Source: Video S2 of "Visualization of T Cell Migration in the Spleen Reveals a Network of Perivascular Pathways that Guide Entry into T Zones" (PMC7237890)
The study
The authors use intravital two-photon microscopy of the surgically exposed spleen in anaesthetised mice to study how circulating T cells move in and between the red pulp, marginal zone (MZ) and white pulp (T zones and B cell follicles, FO).

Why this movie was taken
It gives an overview of T cell and follicular B cell movement with the compartments labelled, without transferring B cells. Actin-CFP mice were reconstituted with a 1:1 mix of hCD2-DsRed and CD19cre/cre YFP bone marrow. Red: T cells (DsRed, about half of them). Green: follicular B cells (YFP, about half; MZ B cells are unlabelled). Blue: CFP from non-haematopoietic (stromal) cells plus collagen second harmonic, in one detector. Single view, 69 µm z-stack. Early frames carry compartment labels and a white line at the MZ-FO border; white arrowheads are added by the authors. The movie ends with a time projection (all time points merged; stroma and T cells), not a live frame. Clock in min:sec from 00:00; exact interval not given (15-30 s in the general methods). Scale bar 50 µm.

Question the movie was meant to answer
Where are T cells and follicular B cells in this region, and where does cell movement occur over time?

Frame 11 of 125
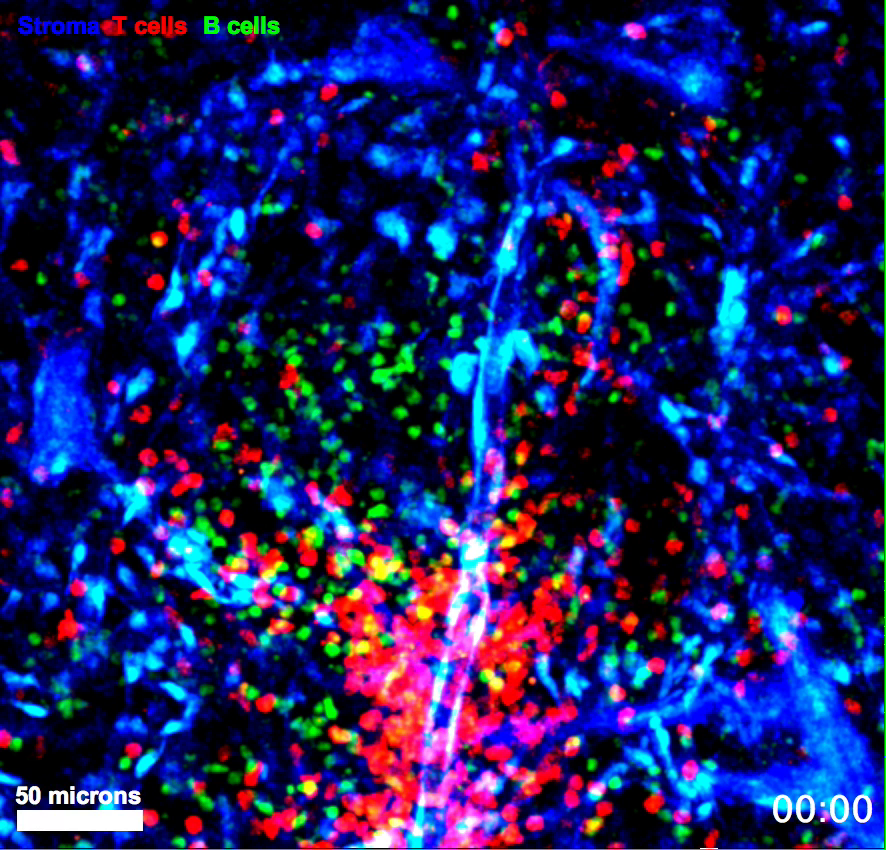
The white pulp of the spleen is a lymphocyte compartment built around arterioles. Blood empties largely into the open marginal zone and red pulp, so T and B cells must find their own way in. From other work, stromal CCL19/CCL21 hold CCR7-bearing T cells in a sheath around the central arteriole, while CXCL13 draws CXCR5-bearing B cells into follicles. The movie asks where T cells and follicular B cells sit and move across these compartments, and so might show the routes between them.

At time zero the system is already sorted. DsRed T cells pack tightly around the arteriole, whose CFP-positive wall appears as two parallel lines, forming the T zone. YFP B cells gather beyond its tip and to one side, probably a follicle, and mix with T cells where the two zones meet. Scattered T cells lie farther out among stromal cells, probably in marginal zone and red pulp, and some line a curved stromal strand beside the arteriole, a possible path. Broad smooth bands are probably collagen-rich trabeculae.

Only about half of each population is labelled and marginal zone B cells are not, so dark areas are not empty; overlapping signals probably reflect cells stacked in depth. One frame cannot show movement.

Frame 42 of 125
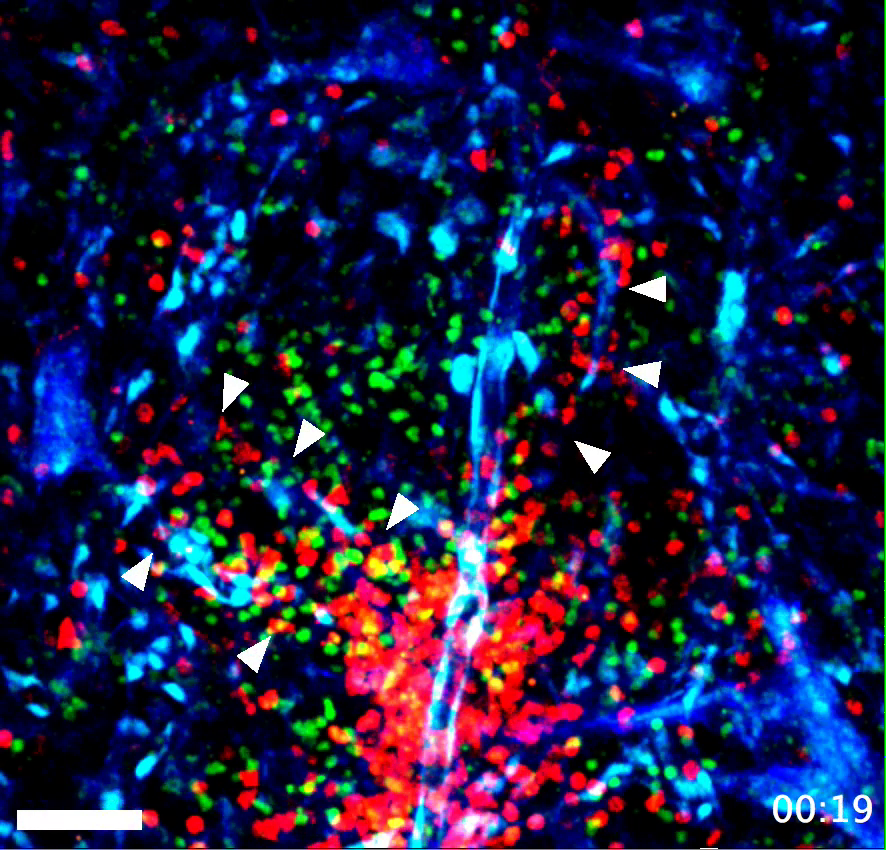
The labels now define the spleen's compartments, and the T cell distribution suggests two routes between them. The T zone surrounds the arteriole, the follicle caps it, and the marginal zone and red pulp lie outside. The authors' arrowheads flank two T cell-rich tracts: one along the curved stromal strand, from near the marginal zone border down toward the T zone, and a broader one on the other side, where T cells crowd among CFP-positive stromal cells between the T zone and the follicle edge. The marked border corrects my earlier reading: the follicle extends to both sides of the arteriole, with few YFP cells on the strand side.

The clock has advanced only 19 seconds, and most lymphocytes stay almost in place, with slight shifts and shape changes along the strand. At roughly 10 µm/min, typical of T cells in other lymphoid tissue, a cell would cover only about 3 µm, so direction cannot be read yet. Stroma may supply adhesive or chemokine guidance there, but that is a guess. The dimmer CFP/collagen signal over so short a time is probably an imaging or display change, not stromal loss.

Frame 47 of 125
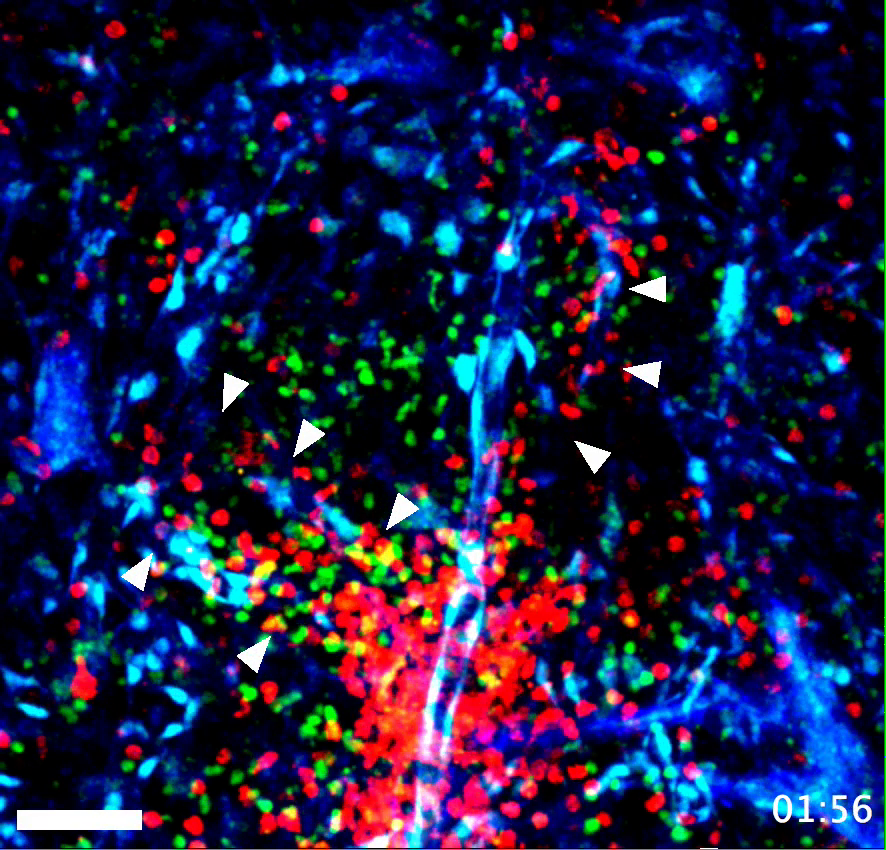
T cells along the curved stromal strand are now clearly moving, while the compartments keep their layout. Over about 97 seconds, DsRed cells there change neighbours and shape, and the lower cluster thins out. One T cell on the inner side of the strand climbs about 7 µm onto its bend, the first sign that T cells crawl on this surface. The arteriole wall and most stromal cells hold position within about 1 µm, so this is active crawling rather than tissue drift. At the typical speed I gave earlier, a cell would cover about 16 µm, so shifts of this size fit. The other strand cells show no common direction, and cells leaving the imaged depth could also explain the thinning.

Most T cells in the outer marginal zone and red pulp stay round and nearly in place, perhaps because they lack a guiding surface or are held there. One large T cell in the outer tissue beyond the broader tract is an exception: it stretches and crawls about 18 µm (roughly 11 µm/min), so these cells can move. In the second tract, T and B cells also reshuffle, but crowding hides individual paths. Follicular B cells shift locally without leaving the follicle in bulk.

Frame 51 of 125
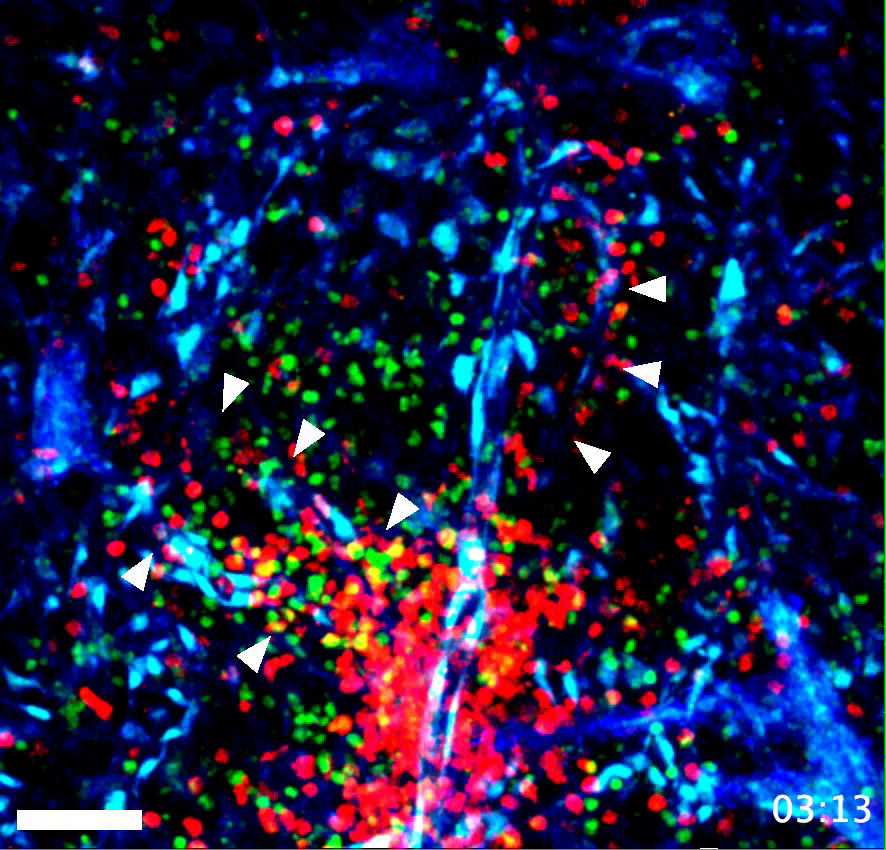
T cells and follicular B cells keep crawling within both marked tracts, and the traffic still looks like mixing rather than a one-way stream. In the broader tract, DsRed and YFP cells change neighbours over about 77 seconds, and one T cell stretches alongside a CFP-positive stromal cell. Another elongates just outside the tract's lower edge. On the curved strand, the T cell that climbed the bend advances another 7 µm along it, toward the place where the strand meets the arteriole. That cell is crawling on the strand, not merely lying beside it. T cells beside the arteriole at the T zone tip also lengthen, so crawling along stroma or vessel wall may not be unique to the tracts.

Between 02:15 and 02:34 additional stromal processes appear at the far side of the strand. This is too abrupt for stromal growth and probably reflects a small depth shift, which weakens my earlier reading of the thinning lower cluster.

Most outer T cells still hold position, but the large one that crawled earlier moves another 11 µm as a stretched rod. The follicle remains B cell-rich despite local shifts.

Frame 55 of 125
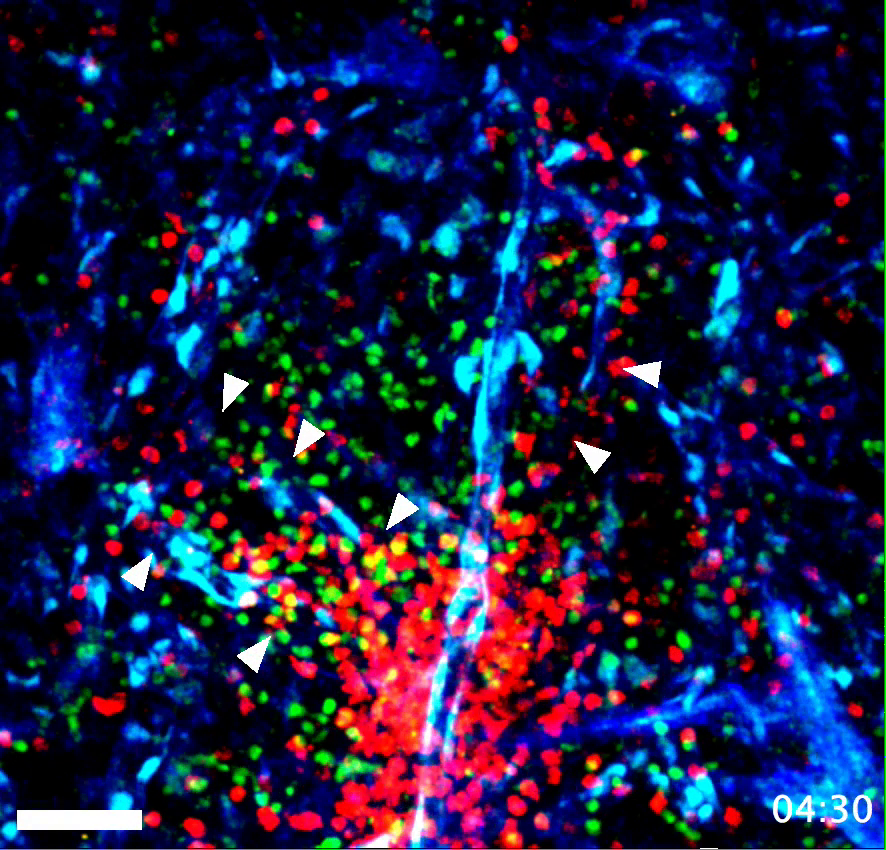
T cells keep crawling while the T zone and follicle hold their places, so each compartment keeps its make-up although its cells keep moving. Two cells show it best. The elongated T cell just outside the broader tract's lower edge advances about 10 µm toward the T zone in 77 seconds (roughly 8 µm/min), changing from a crescent to a compact shape, as expected of amoeboid crawling. Meanwhile the T cell on the strand's bend advances about 9 µm and reaches the arteriole, which takes it away from the T zone. Their opposite headings argue against a single inward stream.

Stretched shape alone is a poor guide to travel: T cells beside the arteriole become more compact while moving little, and the outer rod-shaped cell slows to about 5 µm over the same interval. T cells still crowd the curved strand's upper bend and remain sparse near its lower end.

More YFP B cells are detectable between arteriole and strand, supporting a follicle on both sides. Because their number rises and falls from frame to frame while the rest of the follicle stays the same, dim cells at the edge of the imaged depth probably explain this better than B cell influx.

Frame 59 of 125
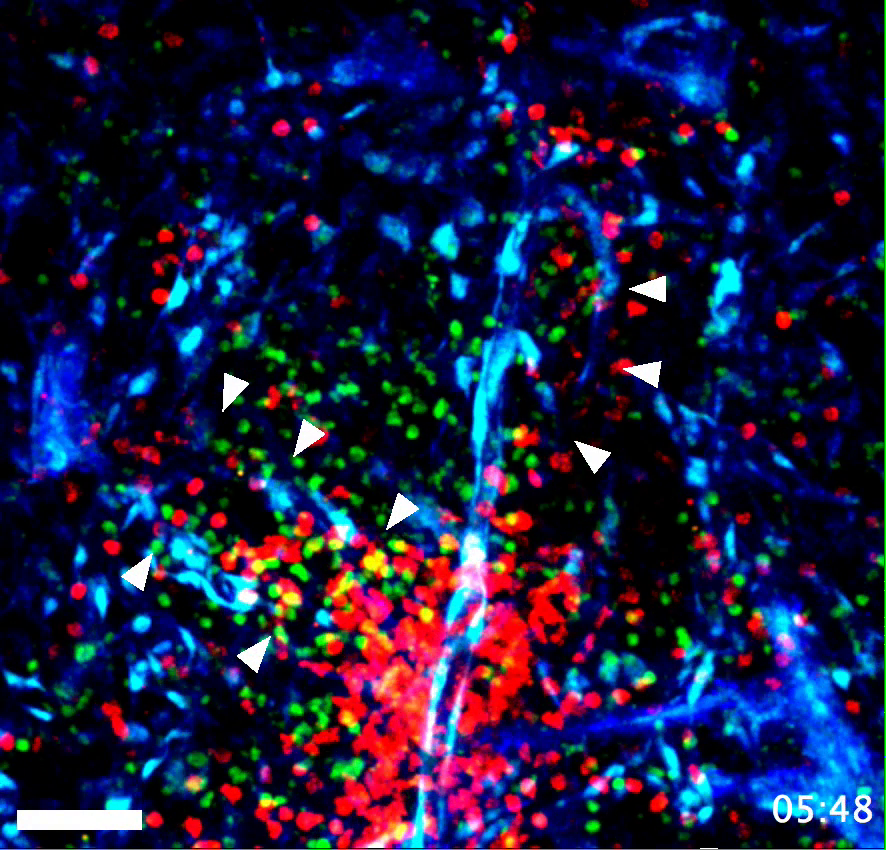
A T cell completes a passage over the strand's bend: it moves past the arteriole junction by about 05:09 and disappears into the outer tissue above. T cells therefore can crawl along this structure, here at roughly 6–7 µm/min and away from the T zone. That speed matches T cells in the splenic white pulp in other work (PMC13721799).

At the compartment edges the traffic still shows no single direction. Near the middle of the broader tract's follicle side, one DsRed T cell appears to move about 10 µm away from the T zone in the first 40 seconds, then settles beside another T cell among YFP B cells. The earlier T cell at the tract's lower edge moved inward, so together they suggest two-way traffic, with bursts and pauses typical of amoeboid T cells, though crowding makes this cell's identity uncertain.

Other T cells around the strand's top regroup, but the T cell beside the middle arrowhead barely moves, so contact with the strand does not guarantee travel. Several round outer T cells also hold position, probably retained by adhesion or lacking a cue to move. The compartments remain intact.

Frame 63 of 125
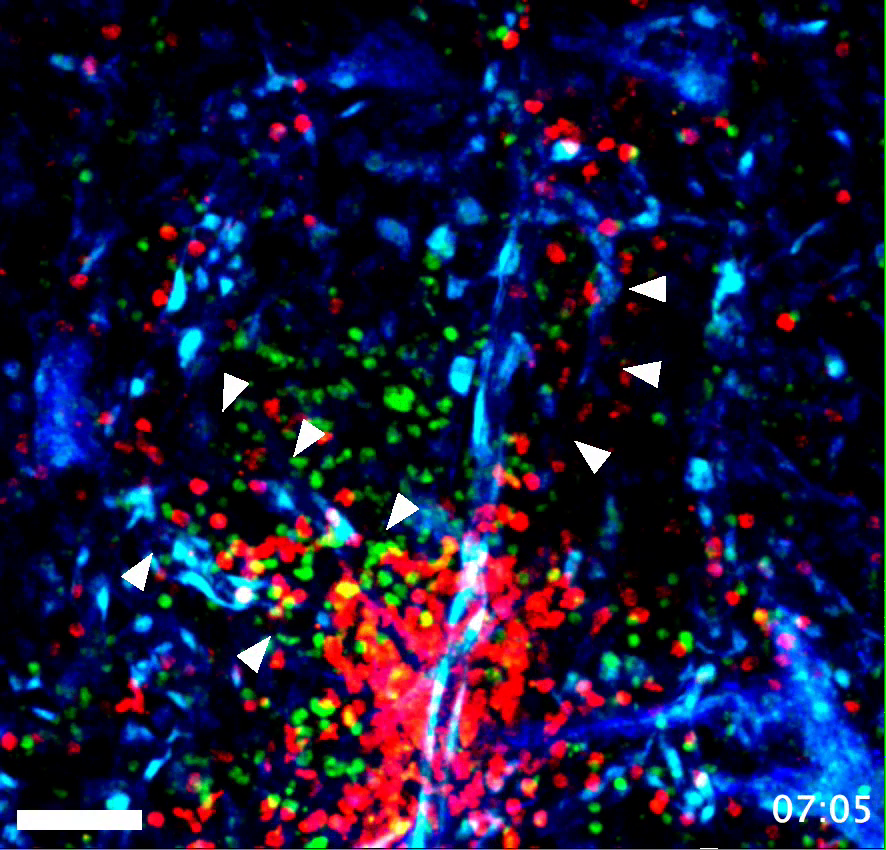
T cells keep rearranging inside the T zone while the compartment keeps its shape, so T zone retention does not mean immobility. Near its edge on the strand side of the arteriole, a ring of DsRed T cells around a dark gap opens and loosens into an irregular cluster over about 77 seconds. Unlabelled T cells or stroma probably occupy the gap, so this is likely neighbour exchange rather than net exit.

On the strand's bend, a second, dimmer T cell advances about 8 µm toward the arteriole, retracing the path of the first. Two cells in turn on the same line suggest that the bend itself guides them.

At the T zone-follicle boundary, closely overlapped DsRed and YFP signals resolve into separate T and B cells, supporting stacking or passing contacts rather than double-labelled cells. B cells remain mixed with T cells there, but neither compartment is overrun.

Several round outer T cells still stay put. T cells lower on the strand dim and fragment together, but all three signals weaken across the whole field at the same time, so this cannot be read as the tract emptying.

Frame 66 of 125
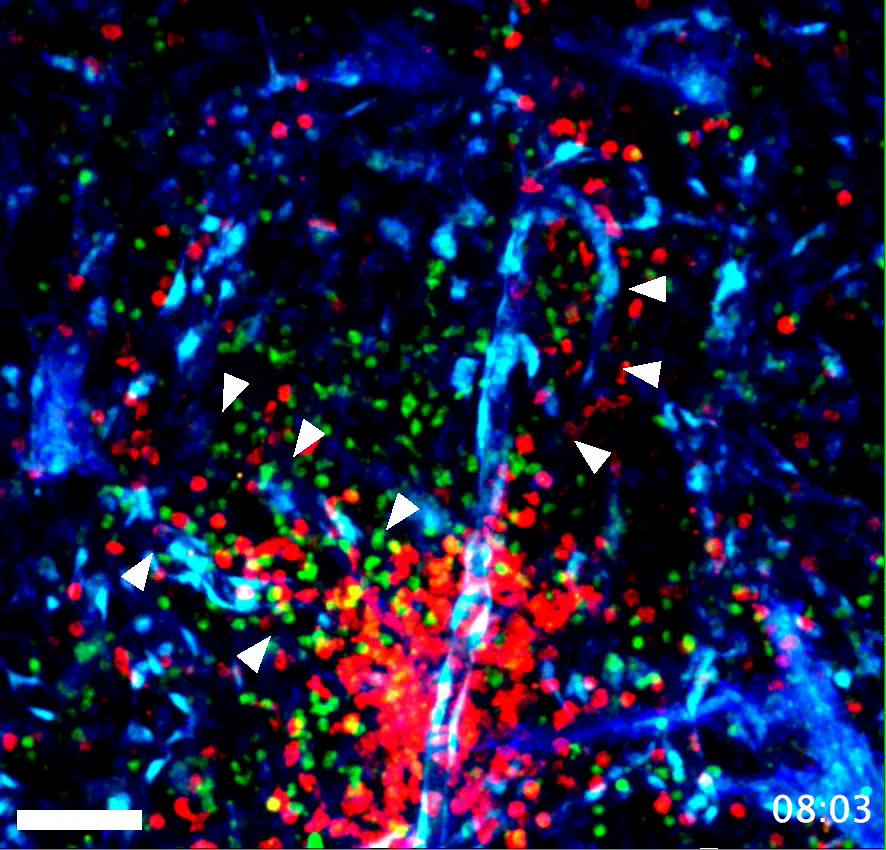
T cells on the curved strand now look like perivascular cells. The strand can be followed over its top to the arteriole, forming a continuous hook. Its outline was already traceable in the opening frames and simply brightens now, as the whole field recovers from its dip, so this is not growth. I would revise "stromal strand" to a probable arteriole branch with its surrounding stroma and collagen, which would give T cells a physical surface linking the outer compartments to the white pulp.

The second T cell that advanced along the bend now sits as a compact body at the arteriole junction, about 5 µm further on, so it used the same path as the first. T cells also appear inside the hook, but the brightening prevents me from calling those arrivals. Near the lower arrowheads, dim T cell signal forms a broken chain, probably cells at the edge of the imaged depth; no direction is evident.

In the T zone, the loosened T cell group draws into a compact cluster again, supporting local exchange rather than exit. A bright YFP clump in the follicle separates into single B cells, suggesting brief contacts or overlap in depth.

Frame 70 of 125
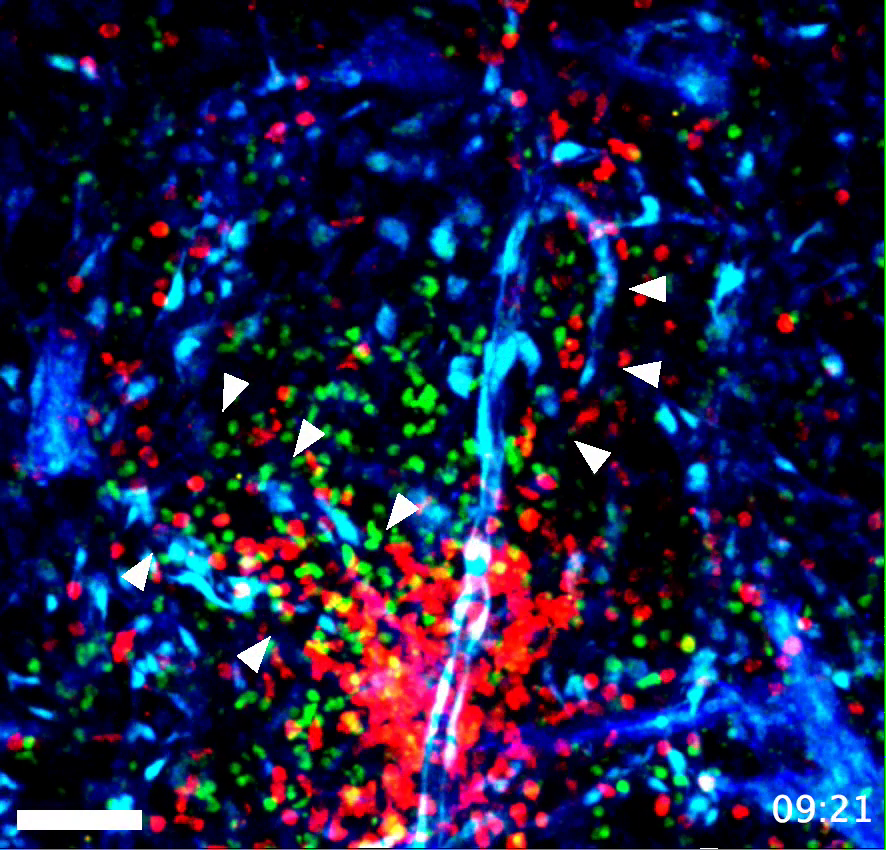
T cells keep travelling along the hook while its wall stays visible. The T cell at the arteriole junction moves on by about 9 µm into the outer tissue, repeating the route of the cell that left near 05:09. The dim DsRed cells inside the bend fade from place, those above it regroup, and more compact T cells stand out between the arteriole and the strand's lower end. The broken chain by the lower arrowheads resolves into cell bodies, as expected if cells at the edge of the imaged depth came into view. Two outward passages over the bend do not make a net flow.

Between arteriole and strand the traffic runs the other way. A T cell that sat against a small stromal body beside the arteriole, within the follicle side, moves about 14 µm toward the T zone in 77 seconds and meets a round T cell just beyond the T zone tip. The long DsRed shape at 09:21 is these two cells touching, not one cell stretching.

At the T zone-follicle edge, B cells also elongate beside a CFP-positive stromal cell, suggesting that stroma may guide or confine both lymphocyte types. The compartments stay distinct, and several outer T cells remain parked.

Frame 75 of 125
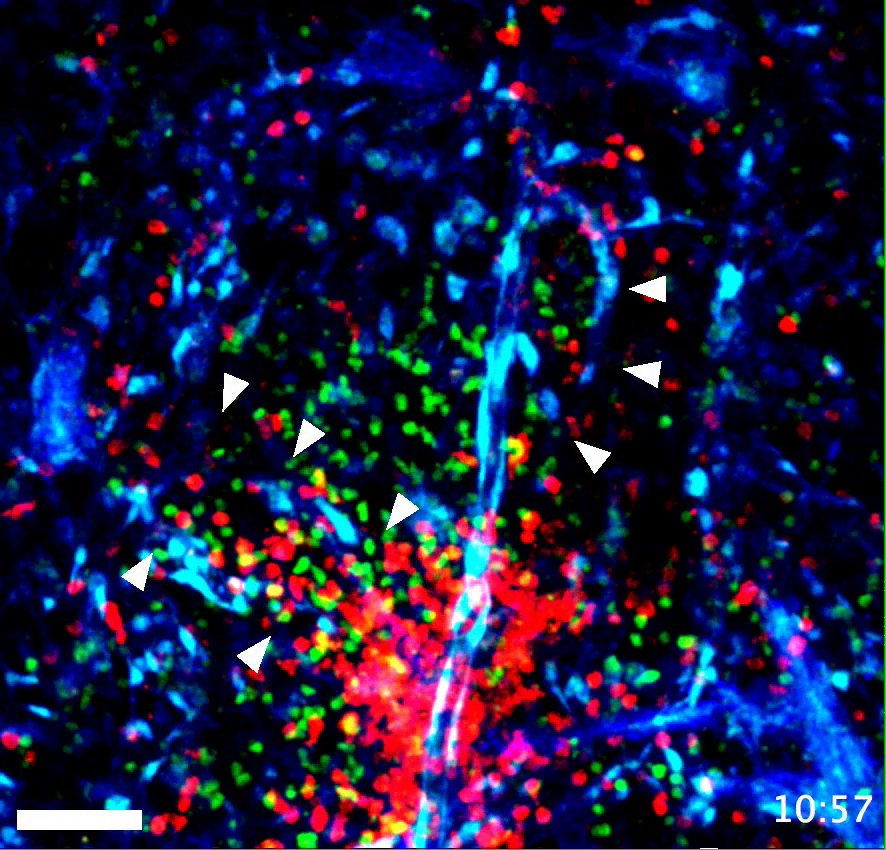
A third T cell crosses the hook, this time ending up against the arteriole. A dim DsRed cell just outside the bend slides about 15 µm along its upper side to the arteriole junction in 97 seconds, in small steps from frame to frame. Its path can be followed and the bend stays visible, so this is probably perivascular crawling. A rounded CFP-positive body beside the arteriole vanishes in the last step, so depth still fluctuates slightly, and the cell's dimness leaves some doubt about its identity.

Just beyond the T zone tip, the two touching T cells draw together into one compact cluster by 09:59. From 10:19 a YFP B cell signal increasingly overlaps it. A further T cell climbs about 7 µm along the arteriole from the T zone tip and appears to join by 10:57, when DsRed partly wraps the B cell. More than one T cell therefore probably contributes to this overlap. It could be a set of passing contacts of the kind expected where T and B cells share space, or stacking in depth; nothing here shows antigen recognition.

T cells at the T zone's follicle edge separate into individual bodies, while YFP cells still dominate the follicle. Several outer T cells remain parked, so local motility continues without visible bulk exchange.

